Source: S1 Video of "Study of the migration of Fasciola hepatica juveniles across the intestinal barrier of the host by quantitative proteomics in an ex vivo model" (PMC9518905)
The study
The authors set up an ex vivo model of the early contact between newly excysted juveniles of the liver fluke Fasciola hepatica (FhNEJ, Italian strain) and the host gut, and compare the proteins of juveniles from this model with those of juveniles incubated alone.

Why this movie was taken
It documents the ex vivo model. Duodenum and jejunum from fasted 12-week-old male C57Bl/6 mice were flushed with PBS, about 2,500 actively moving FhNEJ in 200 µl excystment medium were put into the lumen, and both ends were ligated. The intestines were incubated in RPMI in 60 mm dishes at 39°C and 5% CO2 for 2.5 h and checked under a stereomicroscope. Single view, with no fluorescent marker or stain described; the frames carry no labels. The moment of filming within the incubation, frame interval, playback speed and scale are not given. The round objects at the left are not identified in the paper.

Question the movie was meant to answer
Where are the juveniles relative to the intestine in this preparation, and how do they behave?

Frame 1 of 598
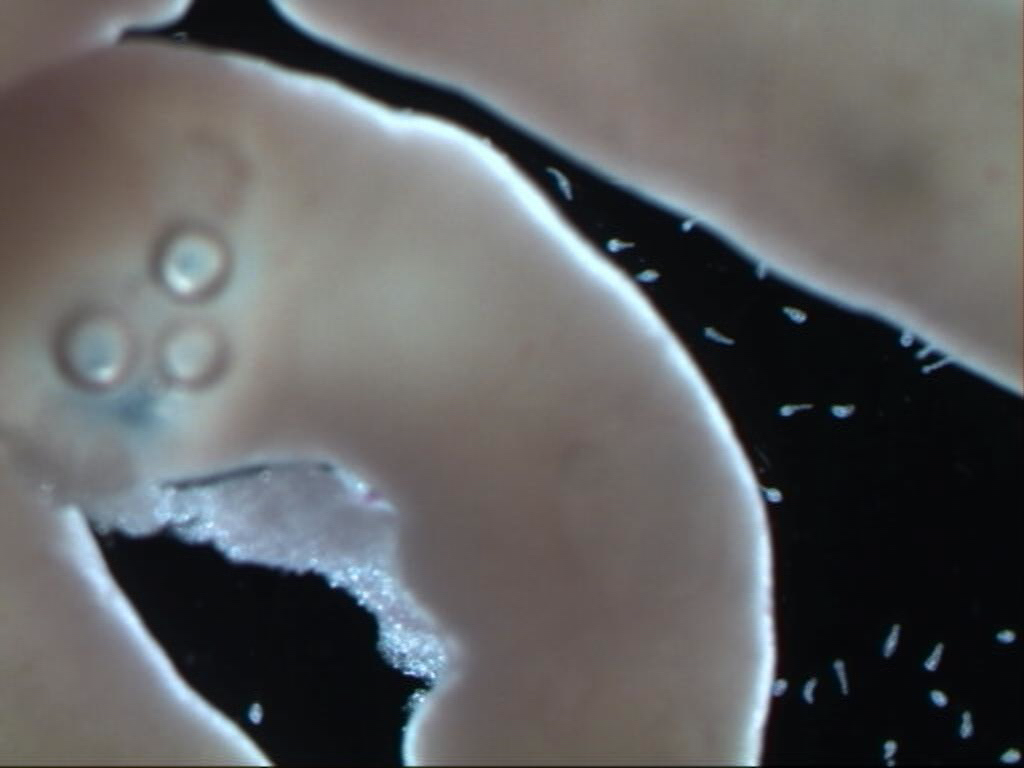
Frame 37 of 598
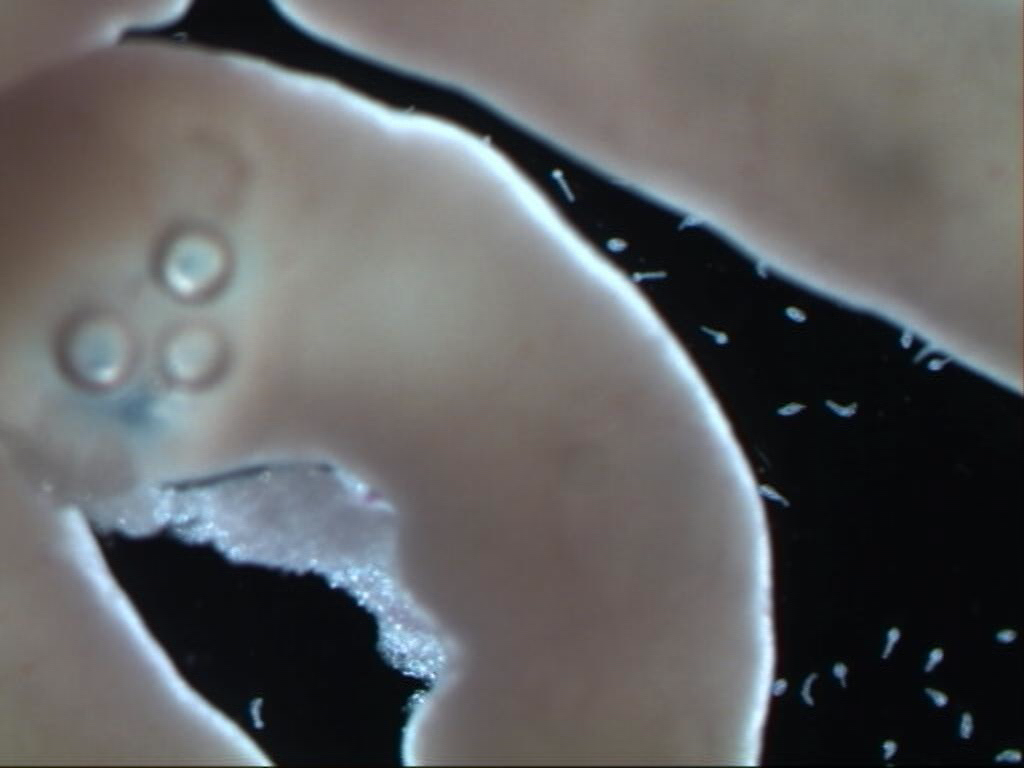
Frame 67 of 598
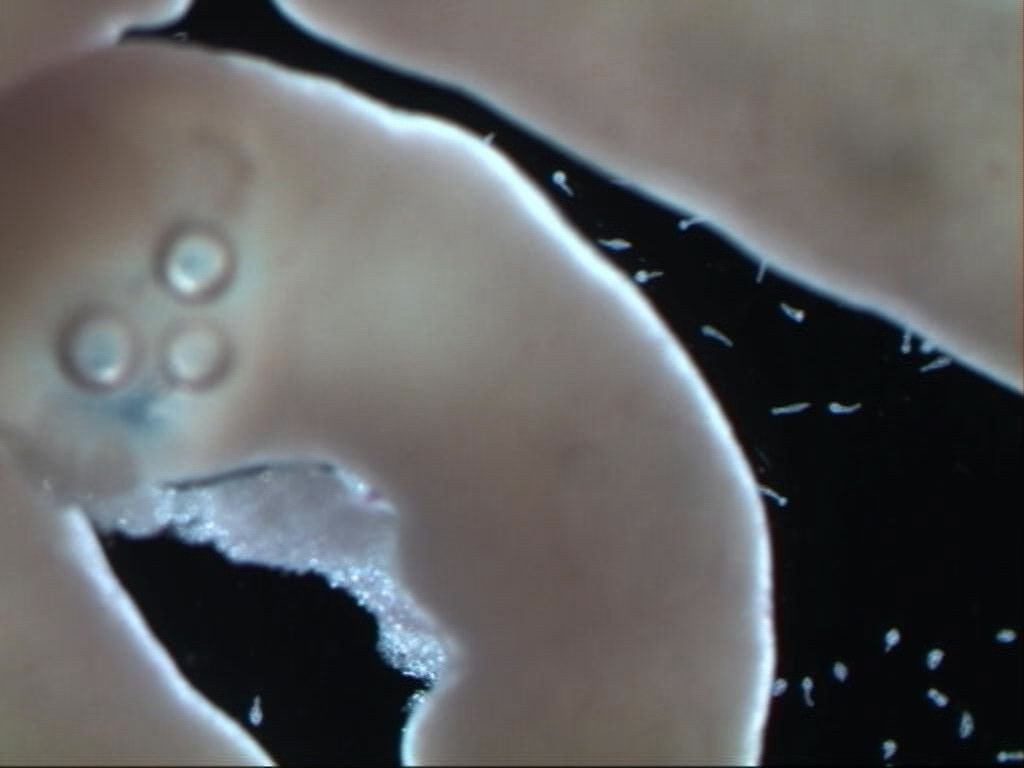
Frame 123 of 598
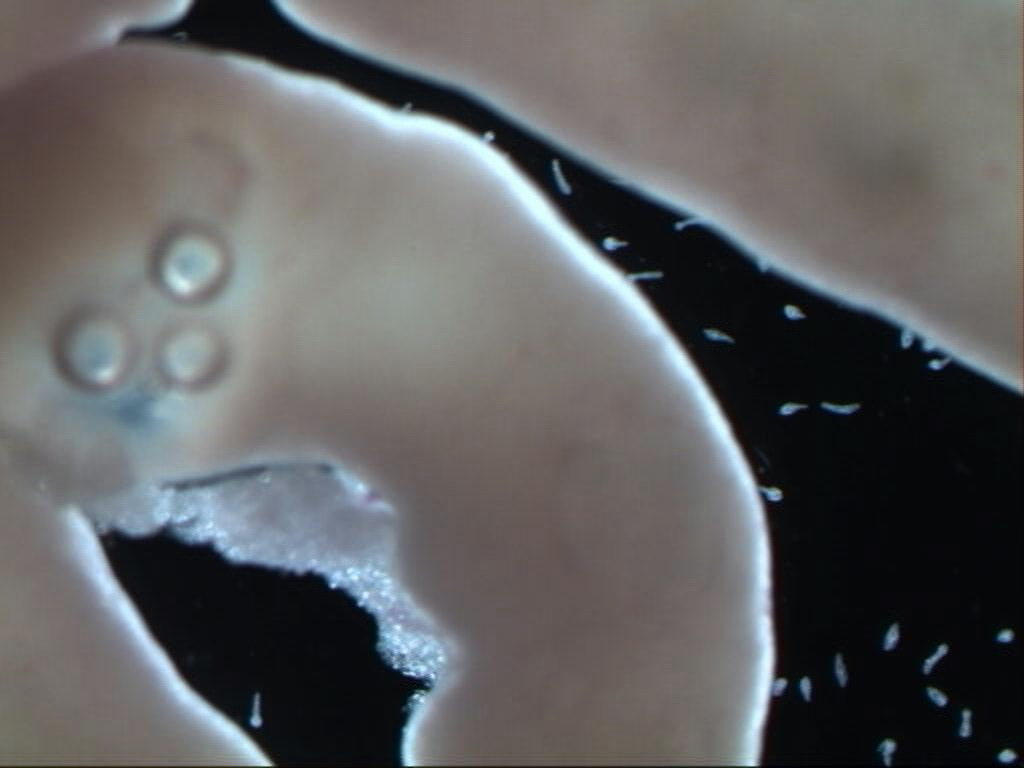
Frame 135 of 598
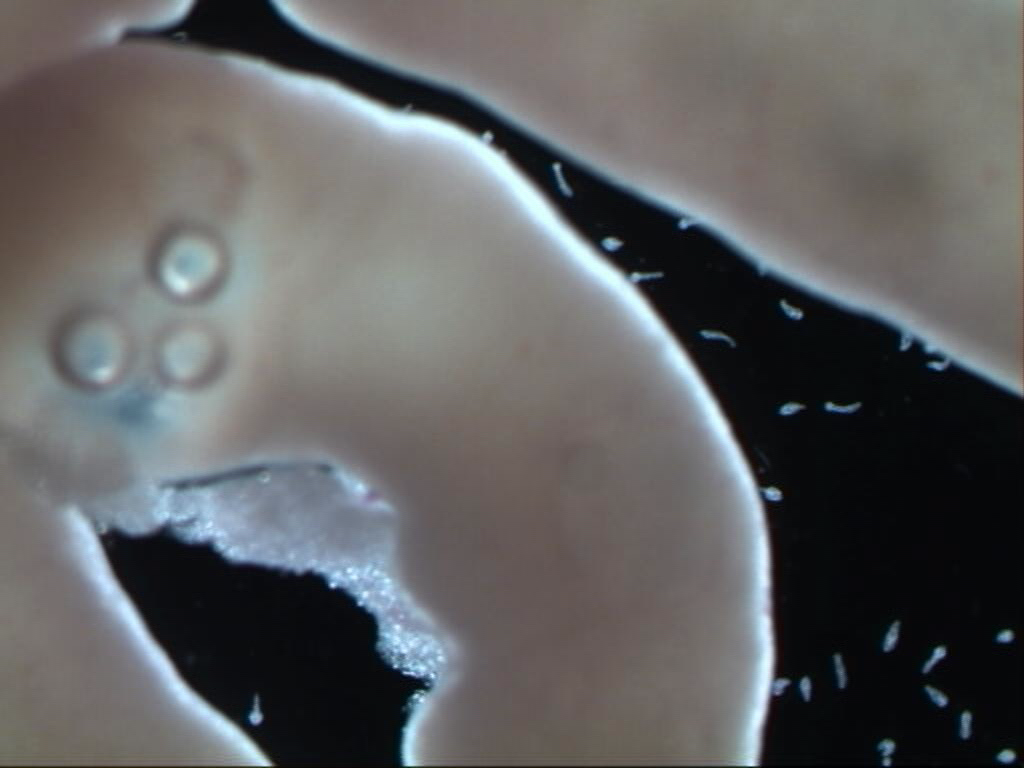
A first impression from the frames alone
Worms creep slowly toward the end that swells, so the strokes are an inefficient directed crawl. Earlier notes treated the fixed swelling end and the small net travel as separate facts. Compared across the sheets, they line up. The outer pair knob toward the curved loop and creep toward it. The free worm knobs on its far side and moves away from that loop. The compact serosal worm and its lost neighbour knob on the gut side and move that way. The worm nearer the neighbouring loop also shifts toward its knob end. Worms in one field thus move in different directions, each predicted by its own polarity, which argues against a common current or stage drift. Travel is only about a third to a half of an extended length over several strokes. Inference: the swelling end leads and holds while the tail is reeled in, as in an inchworm, with much slip. Leading would favour this end being the head, but suckers are not resolved. Displacements are eye estimates from small frames; the narrow-gap worm's shift is too small to count.

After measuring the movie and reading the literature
Young liver flukes creep toward the bulging end
In 11 of 12 young liver flukes that could be tracked in this one film, a bulge started at one end of the body and ran to the other, and the animal crept slowly, with much slipping, toward the end where the bulge started.

Three tests that the mechanism needs could not be run: killed worms, a non-stick surface and a view of the suckers. What follows is therefore about movement, not about how grip is made.

Juveniles lying outside the gut do travel. Dish marks stay within about a pixel, while 11 of 12 worms that could be tracked whole shift by about 9-18 pixels, a third to a half of an extended length. The free worm goes right, the outer pair left, the bottom group mostly up, so one drift or current does not explain it.

Polarity predicts the direction. When the bulge's running direction is read from the first half of the film, on a body axis chosen without regard to travel, 11 of 12 worms move in the second half toward the end where the bulge starts; a stricter mask gives the same count. The exception hardly moves. Two edge worms, outside this count, knob on the gut side and creep to it.

The first reader's wording needs narrowing. 'The end that swells most' fails in one worm, which is thicker behind for much of the time though its wave starts in front, and it predicts second-half travel well in only 9 of 12. 'Leads and holds' is also too strong. While bodies shorten the front slides back in all ten worms measured, from about a sixth of the rear's gain to all of it; while they lengthen the rear slides back in nine of ten, barely in one of them. Regular strokers keep only 1.8-4.5 pixels per stroke. This is a slipping peristaltic crawl rather than an inchworm. Two further results go against a tidy rule: one worm has a wave without travel, and another's wave order reverses in the second half, when it strokes little, while it still creeps on. 'Directed' means along the worm's own axis; attraction to tissue is not shown.

The source paper describes no gait in the passages read, and its Figures 1, 7 and 8 show none. The kind of movement is already known: the nearest paper opened, PMC4730779, defines normal juvenile motility as circular-muscle waves travelling from anterior to posterior and measures dispersal in agar. By that account the leading end is probably the head, an inference. What remains new is small: polarity matched to displacement worm by worm, and the amount of slip, in one field of one film without scale or frame interval. Interest is modest.

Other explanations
1) Stage drift or one common current: rejected (<3%); static marks fixed, directions differ. Local flow carrying the like-pointing bottom group is not fully excluded, but b5 within it stays put.
2) Centroid bias from shape or stroke phase: mostly rejected (5%); tips and centroid advance over 4-8 cycles in the regular strokers, and two mask thresholds agree. b6 and b7 stroke too few times for this argument.
3) Two-anchor sucker inchworm: about 0.1 as main gait; both ends slip in most worms. Brief sucker use is not excluded.
4) Unequal drag or friction without adhesion: about 0.2 as the sole basis of the travel; fits the slip, untested.
5) Attraction to tissue: not shown. The free worm leaves the curved loop, and a worm at (775,490) knobs outward from the gut; its tip shift of 2-6 px against 2 px of gut edge is too small to count.

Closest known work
Nearest, opened in part: PMC4730779. Same species and juvenile stage; 'normal' motility defined as 'waves of circular muscle contraction travelling from anterior to posterior', and dispersal through agar measured. What is left: each worm's wave direction set against its own displacement, and the size of the slip.
PMC13722327, opened in part: juveniles 'contract in length while staying on site' or 'show forward locomotion', scored by pixel change; no polarity or stride in the passages read.
PMC11938319 and PMC10179147: abstract openings only, not opened; no gait in what was shown. Older non-open literature on fluke crawling could not be searched.

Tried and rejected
Tracks of the narrow-gap worm, the left-edge worm and the (775,490) serosal worm were discarded for bad masks. Region-wide correlation for drift was unreliable, so dish marks were used. Long-range front-to-rear correlation was ambiguous through periodicity; short lags replaced it. A check oriented the axis by net travel and gave b5 the opposite order; a check repeats the test with an axis independent of travel, and there b5 has an ordered first-half wave but no travel. Some lags reach the 30-frame search limit. Fixed-axis slip for the turning free worm was replaced by body-axis slip. 'Thickest end leads' was narrowed to 'the end where the bulge starts leads' because of b6. Shuffling treats worms as independent although the bottom group mostly points one way.

